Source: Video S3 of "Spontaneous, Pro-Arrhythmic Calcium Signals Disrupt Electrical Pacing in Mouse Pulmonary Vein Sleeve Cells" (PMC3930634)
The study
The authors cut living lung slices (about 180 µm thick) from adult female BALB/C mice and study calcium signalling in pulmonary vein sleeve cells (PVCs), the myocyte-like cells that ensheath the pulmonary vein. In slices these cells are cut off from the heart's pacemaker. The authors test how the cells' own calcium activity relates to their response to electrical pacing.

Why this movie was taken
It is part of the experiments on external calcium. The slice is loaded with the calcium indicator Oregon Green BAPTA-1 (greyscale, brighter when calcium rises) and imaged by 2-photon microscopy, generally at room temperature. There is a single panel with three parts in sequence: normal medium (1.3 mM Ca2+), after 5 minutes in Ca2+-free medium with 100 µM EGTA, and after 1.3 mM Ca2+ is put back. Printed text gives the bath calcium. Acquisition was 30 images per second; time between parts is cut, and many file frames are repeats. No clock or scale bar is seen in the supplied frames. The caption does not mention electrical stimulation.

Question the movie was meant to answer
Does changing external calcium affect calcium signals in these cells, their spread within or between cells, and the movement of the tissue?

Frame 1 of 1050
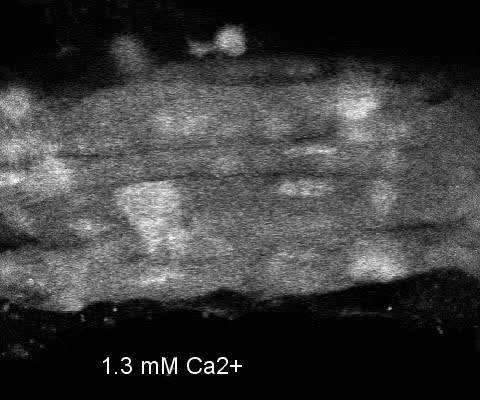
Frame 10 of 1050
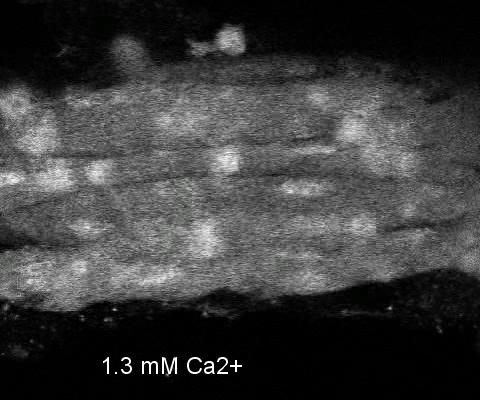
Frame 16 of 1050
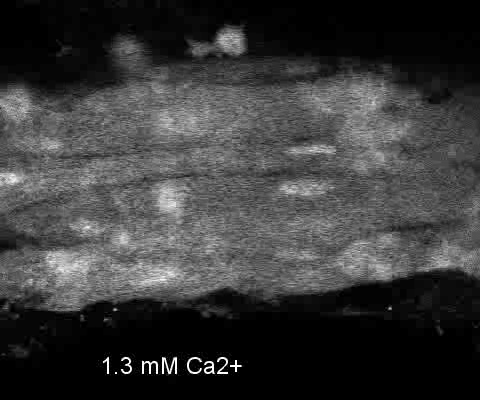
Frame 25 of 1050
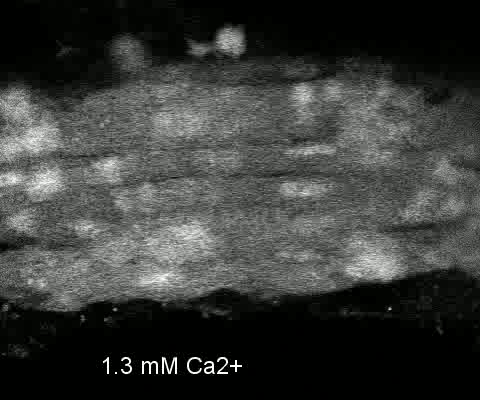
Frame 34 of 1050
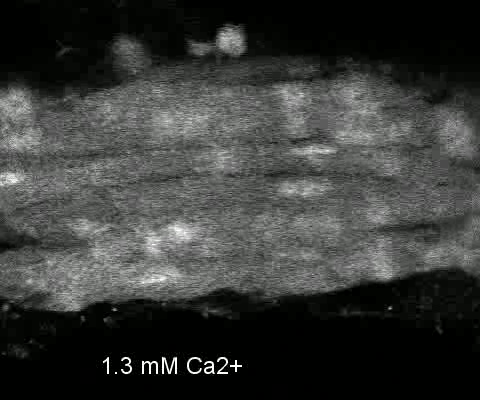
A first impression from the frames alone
The first site to recover appears to be the steadiest clock from before calcium removal. In the frames, the lower-margin patch that ticked about every 12 frames in normal medium (bright in frames 1, 25, 60 and 120) falls on the cell that ignites first after calcium returns (from about 277, clear at 330, 419 and 449). The match allows for the block shift shared by the nuclei and rounded cells. Inference: rank among release sites may be a lasting property of the cell (strong calcium entry, fast SERCA, low ryanodine receptor threshold, or high leak) that survives store drainage. Such a cell could be the likeliest trigger site in an otherwise unpaced sleeve. A position at the slice edge, with quicker bath exchange, could also explain early recovery, though less easily its regularity beforehand.

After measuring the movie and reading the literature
Steadiest calcium site restarts first after calcium returns
In one living slice of mouse pulmonary vein muscle, the spot that pulsed most regularly before calcium was removed was also the first to pulse repeatedly when calcium came back, but one slice cannot tell a built-in trait from a favourable position or coincidence.

Sleeve cells of the mouse pulmonary vein make their own calcium pulses when cut off from the heart. Here the slice is silenced by calcium-free medium and then given calcium back. Was the first site to wake already special?

For this one site in one slice, yes. What cannot be tested here is why: there is no second removal, second slice or tracer for bath arrival.

The tissue moved almost as a block, by 30 and 17 pixels, and the lower-right patch matches its later position with r=0.96. The outline of its pulses before removal contains nearly all of the first faint pulses after return. Before removal it pulsed every 11.8 file frames with an interval CV of 0.09. It ranks first of 25 sites in regularity, and first in each half of the baseline. A compression refresh shares the 12-frame period, but quiet patches barely vary, other sites keep other periods, and this patch later ticks every 16 frames. It is silent without calcium, shows local puffs at 279-307, a wider wave at 323-327 and steady firing from 367. It recovers first of 25 at strict thresholds, 90 frames ahead, and second, by 4 frames, at a looser one.

Is this a lasting property of the cell? Position certainly matters for calcium entry: the slow resting rise comes earlier near the margin (rho 0.66). Closeness to the edge alone does not explain the pulses. In a strip about 20 pixels inside the lower margin, the 9 points in this cell start at 279-331 and the other 36 at 349-717. A locally better exposed patch remains possible.

A wider rule, that steadier sites recover sooner, is not established. With this cell left out, one regularity measure gives rho -0.37 to -0.63, and misaligned maps lose it. But interval CV predicts nothing (0.04 to 0.11), second-half regularity predicts little, only 3 of the 6 steadiest sites are among the first 6, and unfiltered versions are weak, with edge distance stronger.

The source paper reports recurrent wave origins and cell-specific rates, and says the initial pattern was not restored. It does not say who recovers first. The nearest parallel is islet first responders, which tend to lead again and also lie near the edge. Video S2 cannot test this. Observation confirmed; interpretation partly supported; entry, pumping, receptor threshold and leak untested.

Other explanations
1. Position or bath exchange, about 35%. For: the slow resting rise is earlier nearer the outline (rho 0.66) and this site has one of the earliest rises (301; one site is earlier, 293). Better access could also support regular firing beforehand. In less filtered site sets edge distance was the strongest predictor of onset (rho 0.48-0.73). Against: along a strip about 20 px inside the lower margin, 9 adjoining points in this cell start at 279-331 while the other 36 start at 349-717, so edge distance alone does not explain it; and edge distance predicts onset poorly once dim sites are dropped (0.08-0.31). Flow direction, tissue depth and overlying layers are unknown, so a locally exposed patch is not excluded.
2. Chance, chosen after the fact, about 15%. One of 25 sites would match top rank with first place by luck in about 4% of slices, but the site was picked because it matched.
3. Damaged or leaky margin cell, about 4%. Against: resting brightness in part 2 is 80 against 68-84 in five lower-margin comparison patches, and part-1 trough 107 against 86-109; the paper reports that active cells exclude propidium iodide. The movie itself has no such stain.
4. Codec or registration artefact, about 1%. Against: see checks in the observation.

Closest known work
Nearest opened: PMC3930634 (source). Same: tissue, movie, recurring wave origins and cell-specific rates in normal medium. Left as new: the steadiest of 25 sites before removal is the same place that first resumes after silence, in one slice.
PMC9506623 (opened, passages): beta-cell first responders in islets lead again on repeat stimulation within 1-2 h (same cell in 35%, nearest neighbour in 35%), lie nearer the periphery and are more excitable. Same logic and the same position confound; different tissue and stimulus, no baseline clock.
PMC5818479 (opened, passages): rat pulmonary vein myocytes vary in tubules, channel-receptor coupling and calcium events. A possible substrate, no removal/return test.
PMC9091312 (opened, passages): sinoatrial model with cell-to-cell variation in pump rate and L-type conductance. No calcium-return order in passages read.
PMC3967686 (opened, passages): calcium entry raises wave rate in urethral interstitial cells. No recovery ranking in passages read.
PMC8069964 (listing only): review of sinoatrial cluster hierarchy.
Ten searches of open papers found no report linking baseline regularity to recovery order in sleeve cells; paywalled papers were not searched.

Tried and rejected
Relative-fluorescence onsets at all 34 sites: noise crossings at dim edge sites (up to 9 false events in part 2 or before 240), regularity rho -0.14 to -0.27, edge distance 0.48-0.73. Replaced by noise-scaled repeated events at 25 bright sites (0 false events); the choice was made after seeing the first result. Dense grid of 627 overlapping squares: regularity rho -0.21 overall, -0.07 in active squares outside this cell. Predictors that failed: interval CV (0.04-0.11), event number, second-half regularity. Top-6 overlap 3 against 1.4 expected: not convincing. Video S2 as replicate: wrong manoeuvre; its sites also differ in interval CV, 0.17-0.57. Leaky-cell reading: ordinary brightness. Codec origin of the 12-frame rhythm: excluded by other sites and by the later 16-frame rhythm.

